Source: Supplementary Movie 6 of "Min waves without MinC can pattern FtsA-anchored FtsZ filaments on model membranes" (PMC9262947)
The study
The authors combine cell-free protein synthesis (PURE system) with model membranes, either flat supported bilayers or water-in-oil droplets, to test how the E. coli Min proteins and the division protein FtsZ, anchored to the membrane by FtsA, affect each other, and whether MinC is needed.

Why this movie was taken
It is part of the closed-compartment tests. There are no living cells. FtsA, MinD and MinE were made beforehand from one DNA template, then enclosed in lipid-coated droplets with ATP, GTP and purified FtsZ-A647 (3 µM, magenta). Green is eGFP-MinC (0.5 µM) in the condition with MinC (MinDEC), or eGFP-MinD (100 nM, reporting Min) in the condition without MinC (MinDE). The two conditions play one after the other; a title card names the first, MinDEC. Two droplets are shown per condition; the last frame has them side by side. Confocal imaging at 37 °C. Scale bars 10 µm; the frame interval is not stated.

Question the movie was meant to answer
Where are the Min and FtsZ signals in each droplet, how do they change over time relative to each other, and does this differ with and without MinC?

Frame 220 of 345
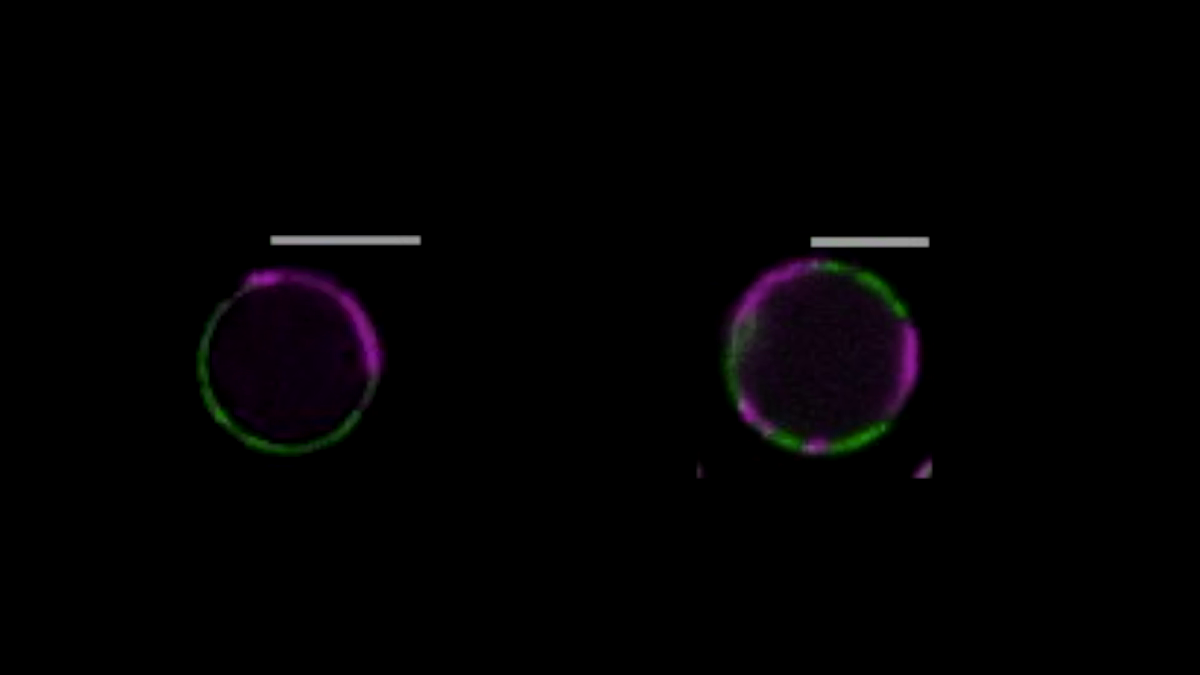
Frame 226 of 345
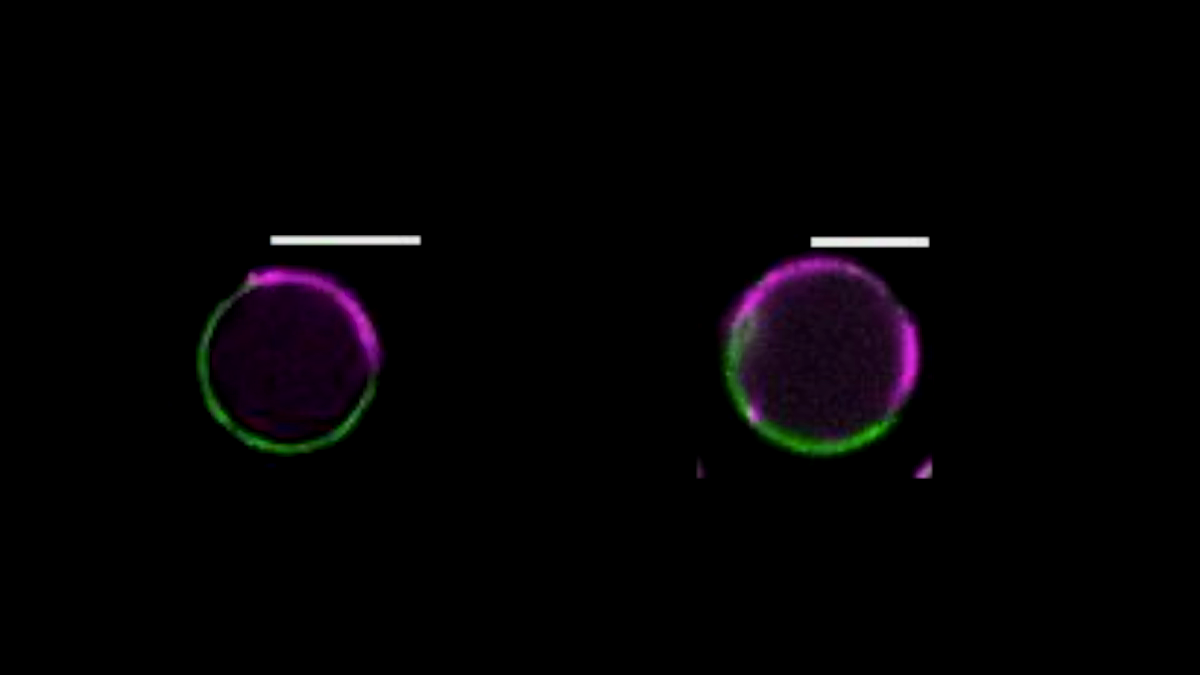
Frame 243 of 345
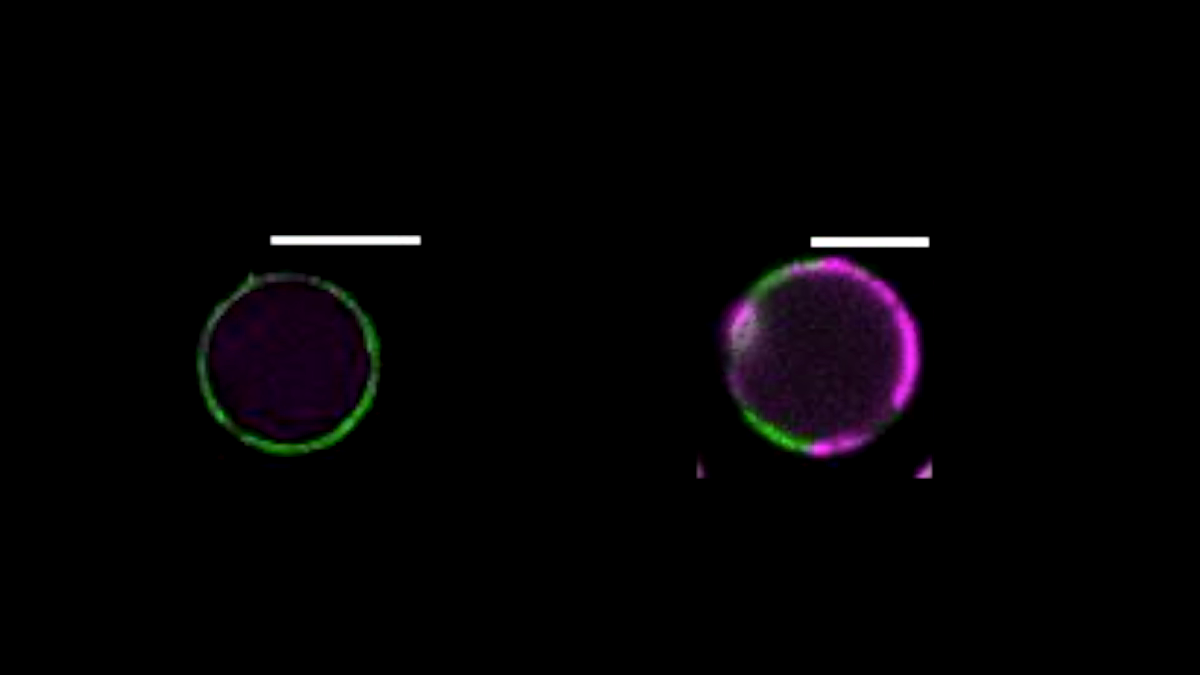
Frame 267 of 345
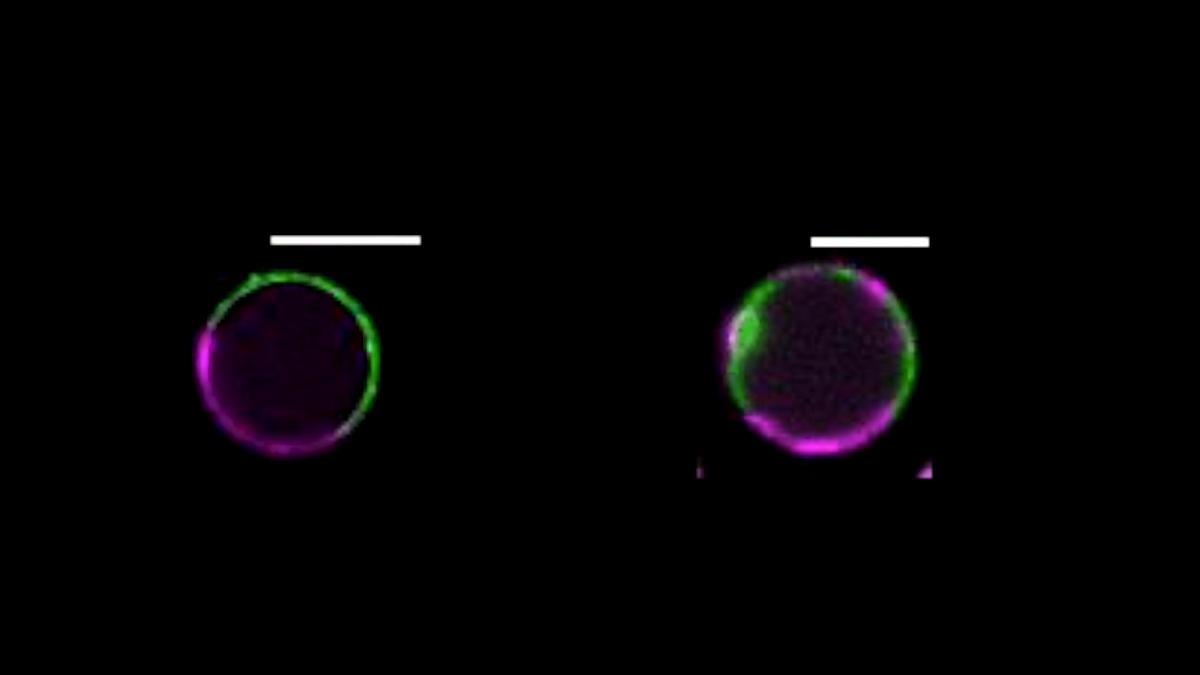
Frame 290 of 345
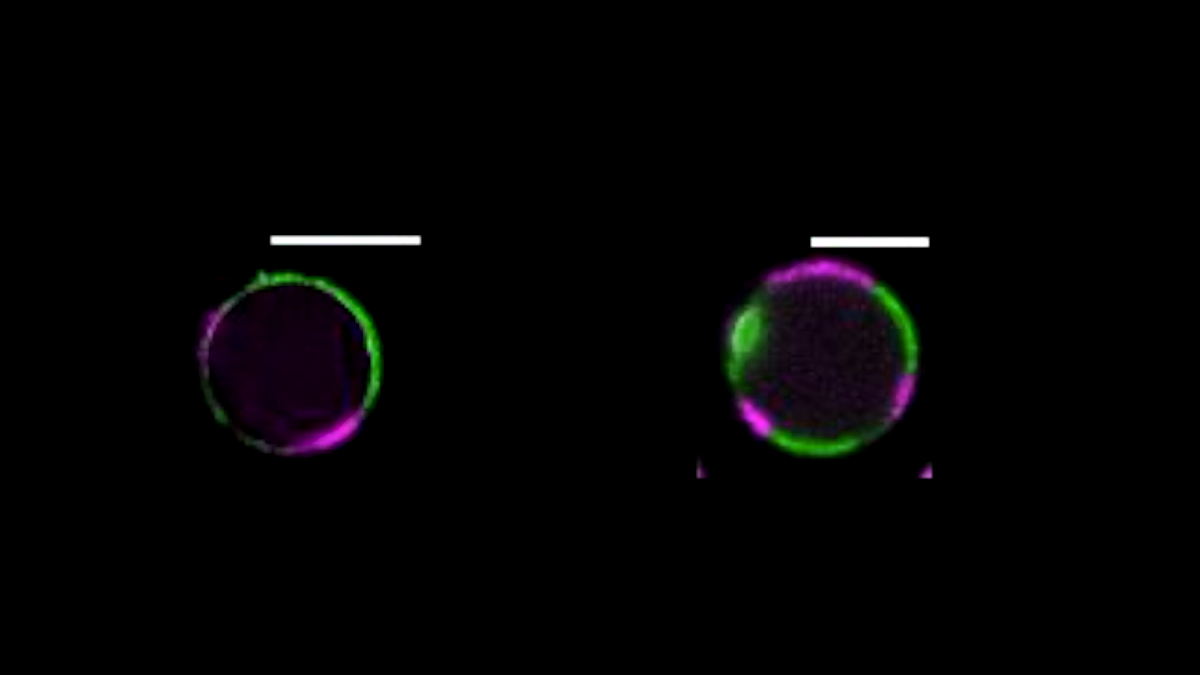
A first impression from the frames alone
MinD opens a hole inside a dense FtsZ arc, then the centre of that new domain is the first part to regain FtsZ. Seen: the right arc is continuous FtsZ at 243. A small pale overlap spot appears in it at 252, becomes an FtsZ-free MinD domain at 261 and widens by 267. At 271 a small FtsZ island sits in a gap within that MinD domain, close to where MinD first entered, while MinD remains on both sides. Inference: the oldest part of the domain clears first, as in an expanding ring or target wave started at a local source, rather than a front coming from the arc ends. Dislodging FtsZ from within needs no pushing from the borders. A curved wave surfacing through the optical plane could give the same sequence.

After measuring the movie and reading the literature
MinD opens FtsZ locally; returning FtsZ looks leftover
In one cell-sized droplet, a MinD patch opens in the middle of a dense FtsZ arc and spreads both ways, but the FtsZ speck that then splits the patch appears beside, not at, the point of first entry, and traces back to FtsZ that was never fully cleared.

What cannot be settled comes first. This is one event, in one droplet, in one optical plane. Whether the opening starts on the membrane at that spot, or is a curved wave crossing the section, is untested. A test of the wider idea that leftover FtsZ seeds new bands came out against it.

MinD and FtsZ exclude each other on the inner surface of these droplets. The first reader saw MinD open a hole inside a dense FtsZ arc, then FtsZ return at the hole's centre, and inferred an expanding ring whose oldest part clears first.

The hole is real. FtsZ is continuous at frame 248; MinD rises at the right-most point at 250-252, and FtsZ there falls to the cleared level by 258. MinD spreads both ways while FtsZ stays bright on either side. Within the plane, MinD did not enter from the arc ends. Five MinD births in strong FtsZ were flagged in three droplets of Movies 5 and 7, two of them perhaps one event.

The central return does not hold as stated. A second MinD rise appears higher on the rim at 258-260 and merges with the first. Between them FtsZ is cleared only partly. Its maximum can be traced through every raw image, fading from 167 to about 60 while moving from +18 to +11 degrees, then brightening to 94 and sliding down. The first-entry site stayed near empty until the island reached it at 275. The island is therefore best read as leftover FtsZ, 1.2-1.5 µm from first entry. At 267 the leftover is flat, so its identity with the island is likely, not proven.

Part of the inference survives. Below the island, MinD is released roughly in arrival order, as in an ordinary travelling pulse. Above it, MinD stays through 293, so there is no symmetric ring. None of the five births elsewhere led to a central return.

Leftover FtsZ is not a general cause. Of eight splits that later filled with FtsZ, six began in well-cleared rim. Seams with more leftover did not re-split more often (4 of 25 against 10 of 41 records, many from repeated sites).

Fig. 4c plots this event in its kymograph without comment; Figs. S6 and S7 show stills only. The nearest published behaviour is cargo accumulating where MinDE waves collide (PMC6158289).

A caution: the left droplet in the movie's MinDE half repeats the MinDEC droplet (correlation 0.987).

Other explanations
1. Expanding ring or target wave, oldest part clears first (first reader), about 15%. For: below the island MinD stays 70-110 s (inferred) and is released roughly in arrival order, starting within about 1.2 µm of first entry; 6 of 8 FtsZ-filling splits elsewhere or here began in well-cleared rim, so MinD release alone can start a split. Against: the upper half is not released through 293; the first-entry site is empty until the island reaches it; 0 of 5 other births show a central return.
2. A curved or tilted wave crossing the confocal plane, about 28% as the whole account, and possible within any account. For: one plane cannot exclude it, pale overlap at 263-267 could be a tilted front, and dome views show complex patches (Fig. 4e, S6c, S7c). Against: nothing decisive. Test (volumetric imaging) cannot be run here.
3. Compression, drift, focus or bleaching, under 2%. The paper's own kymograph shows the same wedge.

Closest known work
Nearest: PMC6158289 (Ramm 2018; passages opened). MinDE moves unrelated membrane-bound molecules; streptavidin and cholesterol-DNA accumulate where MinDE waves collide. Same: cargo at the meeting line of MinD fronts, no MinC. Differs: flat membranes, inert cargo, accumulation rather than partial leftover. Left as new: only one described instance with FtsA-FtsZ in a droplet, already plotted in Fig. 4c.
PMC9262947 (source; opened): same droplet and kymograph, event not discussed.
PMC6823393 (Godino 2019; passages opened): FtsA-FtsZ waves with MinDE(C) on flat membranes and Min modes in liposomes; nothing on openings or seams in the passages read.
PMC9177070 (one passage opened): travelling versus standing Min waves in artificial cells.
PMC8155659 and PMC8175580: listings only, not opened.

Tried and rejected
Target wave as the main account: off-centre, never-cleared island and one-sided release. Central return elsewhere: 0 of 5. General seam-seeding rule: came out negative. Residual as blur or background: the nearest bright FtsZ at 269 is over 4 µm away and cleared rim reads 10-20. Drift: too small. The tracker lost the right MinDE droplet of Movie 5 after frame 318; that part was dropped. MinD patches in Movie 4 become crescents or hollow, but the hollows viewed are dark, without FtsZ. MinDEC droplets were not kymographed, so nothing is claimed about MinC. The first call failed on a missing module.

